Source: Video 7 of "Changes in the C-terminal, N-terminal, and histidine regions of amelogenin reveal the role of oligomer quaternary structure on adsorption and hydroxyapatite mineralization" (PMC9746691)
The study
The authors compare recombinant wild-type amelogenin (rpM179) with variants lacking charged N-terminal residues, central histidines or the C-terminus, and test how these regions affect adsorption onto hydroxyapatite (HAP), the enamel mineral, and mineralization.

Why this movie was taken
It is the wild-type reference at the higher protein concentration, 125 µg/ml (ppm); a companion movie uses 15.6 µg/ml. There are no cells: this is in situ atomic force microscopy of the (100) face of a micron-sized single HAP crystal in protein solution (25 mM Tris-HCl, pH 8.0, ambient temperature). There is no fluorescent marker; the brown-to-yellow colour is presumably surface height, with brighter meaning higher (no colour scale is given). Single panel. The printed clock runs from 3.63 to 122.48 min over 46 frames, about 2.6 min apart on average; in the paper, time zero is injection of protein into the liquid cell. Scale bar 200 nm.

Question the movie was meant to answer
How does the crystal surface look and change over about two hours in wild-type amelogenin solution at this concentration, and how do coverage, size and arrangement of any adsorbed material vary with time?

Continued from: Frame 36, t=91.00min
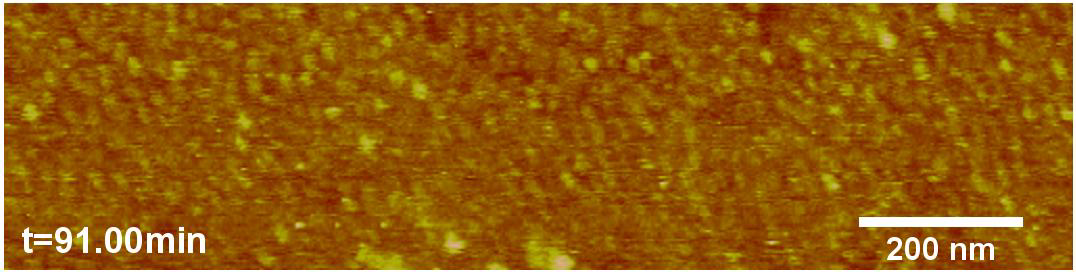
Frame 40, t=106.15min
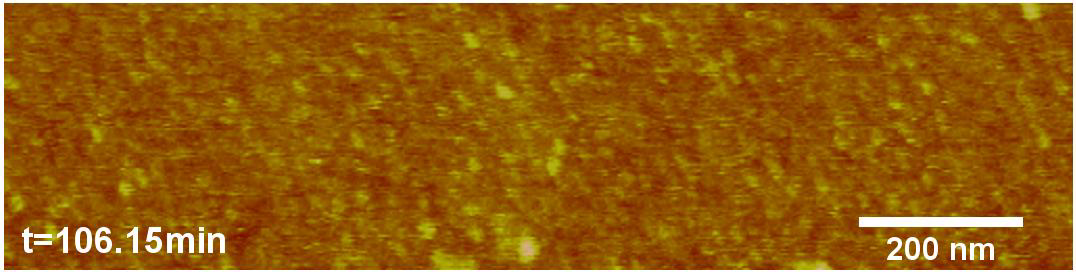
Amelogenin's upper assemblies keep turning over on an intact base layer, but two small cores outlast their neighbours. At the lower edge, the right-hand neighbour that had lasted about 14 min falls to a small grain by 93.57 min. At the same time, the mound at the old group's site gains a tall peak, which is gone by 96.52 min. Loss and gain so close together could mean recapture of shed protein, fresh arrival or dragging by the tip.

The compact particle between them stays in place through 96.52 min. Neither it nor the mound is visible at 100.88 min, because drift carried them past the lower edge. Drift then reverses, and at 106.15 min a similar pair is back; the particle lies within about 10 nm of its former place, so it has probably survived about 23 min since 83.18 min.

The core of the upper mound behaves alike. Its place is marked by a low grain through 96.52 min, a tall particle at 100.88 min and a lower grain at 106.15 min. Protein probably builds up and comes away over the same anchor, perhaps a well-bound assembly or a crystal defect. The grains remain disordered, without a second continuous layer.

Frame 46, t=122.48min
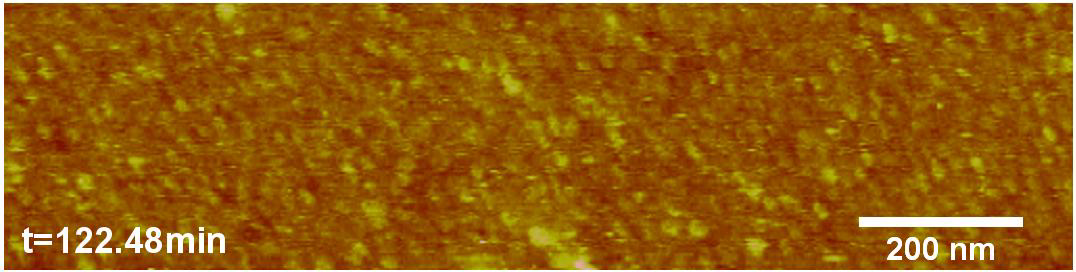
Amelogenin ends the two hours with an intact base layer and protein still gathering at favoured sites. By 108.65 min the compact particle at the lower edge carries a broad hazy shoulder, and the mound to its left is prominent. By 111.33 min the left mound is much reduced, while a slanted mound roughly 80–100 nm long extends from the particle's place toward the edge. Protein may have transferred between them, by itself or with the tip, or landed afresh.

That mound holds its place through 119.83 min, then by 122.48 min is reduced to a smaller cluster beside a tall particle at the edge. The smaller cluster lies within about 10 nm of the compact particle's place, so this spot has carried raised protein in every scan that included it since 83.18 min, about 39 min, although the same molecules need not have stayed. Above it, the core of the former upper mound fades by 117.13 min and a raised grain is back at the same place at 119.83 and 122.48 min.

Between such sites, similarly sized, disordered grains still crowd the face, clearer after 108.65 min probably because tracking improved. No second continuous layer has formed, consistent with strong binding to mineral and weaker, reversible protein-protein attachment above.

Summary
Amelogenin, the main enamel matrix protein, probably binds hydroxyapatite through its charged ends, while protein-protein contacts hold its assemblies together. By 3.63 min, grains roughly 15–25 nm across, probably oligomers, already crowd the (100) face. Furrows and low patches mostly fill by about 17 min, with slight further evening to about 31 min, and the face then keeps a crowded, disordered layer to 122.48 min. One low patch at the right edge stays in place for about 50 min and may be a hollow in the crystal. About a third of the grains are found in place one scan later, more than chance, and the pattern fades over tens of minutes, so some of the layer is held fast while the rest exchanges, moves or is lost in noise.

From about 12 min, and more prominently after 34 min, larger assemblies gather on this layer. Some reach an apparent 80–100 nm. Some vanish within one scan, others last about 14 min, and one particle keeps its place from 22.00 to 50.12 min. Protein re-gathers at particular spots, one of them carrying raised protein in every scan that included it from 83.18 to 122.48 min. Gain and loss continue to the end without a second continuous layer. This suggests firm protein-mineral binding beneath weaker protein-protein attachment, though tip sweeping may cause some turnover.

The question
Coverage is already extensive at 3.63 min, becomes more even by 16.98 min and then stays near a plateau. The grains keep about the same apparent size and show no clear long-range order throughout. Larger clusters come and go above them, clearest at 41.00, 80.87 and 111.33 min.

In the wild-type companion at 15.6 µg/ml, only scattered grains sit on a flat, bare face at 2 min, and grains remain separate at about 246 min, so the higher concentration mainly speeds and densifies coverage. At 125 µg/ml the C-terminus-lacking variant and the histidine variant labelled H8 both build many tall, lasting particles over the first layer, some merging into ribbons in the former; the wild type does not.

This movie lacks a protein-free frame, a height scale and the first 3.6 min, so it cannot give initial kinetics, layer thickness or true coverage. Bare faces in companion movies are smooth apart from steps and pits, so the grains are probably protein. Tip broadening inflates widths, and drift and variable tracking limit the following of individual grains.

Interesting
1. Certain spots gather protein repeatedly: left of centre at 22–77 min, and two places about 180 nm apart from 83–86 min to the end. They may be crystal defects or firmly bound assemblies offering hydrophobic contacts. Confidence is fairly high for the recurrence, which survives drift correction, and low for the cause, because the tip could herd material. Imaging the bare face first, and varying imaging force, would test it.

2. Upper assemblies have very different lifetimes, from under one scan to about 28 min, and some mounds shed bulk but leave a core (85.72–91.00 min). Cores may be bound to the mineral. Confidence is high for the varied lifetimes and low for the cause. Rinsing with protein-free buffer, varying the scan interval and measuring pull-off forces would help.

3. Wild-type protein builds no lasting upper layer in two hours, so bound amelogenin may present a surface that resists stable stacking. Exposed charged C-termini could contribute, since the variant lacking them does stack, but the H8 variant stacks too, so the C-terminus is probably not the whole reason. Confidence is fairly high for the observation and low for the mechanism. Changed pH or salt, and thickness from a scratched window or quartz crystal microbalance, would test it.

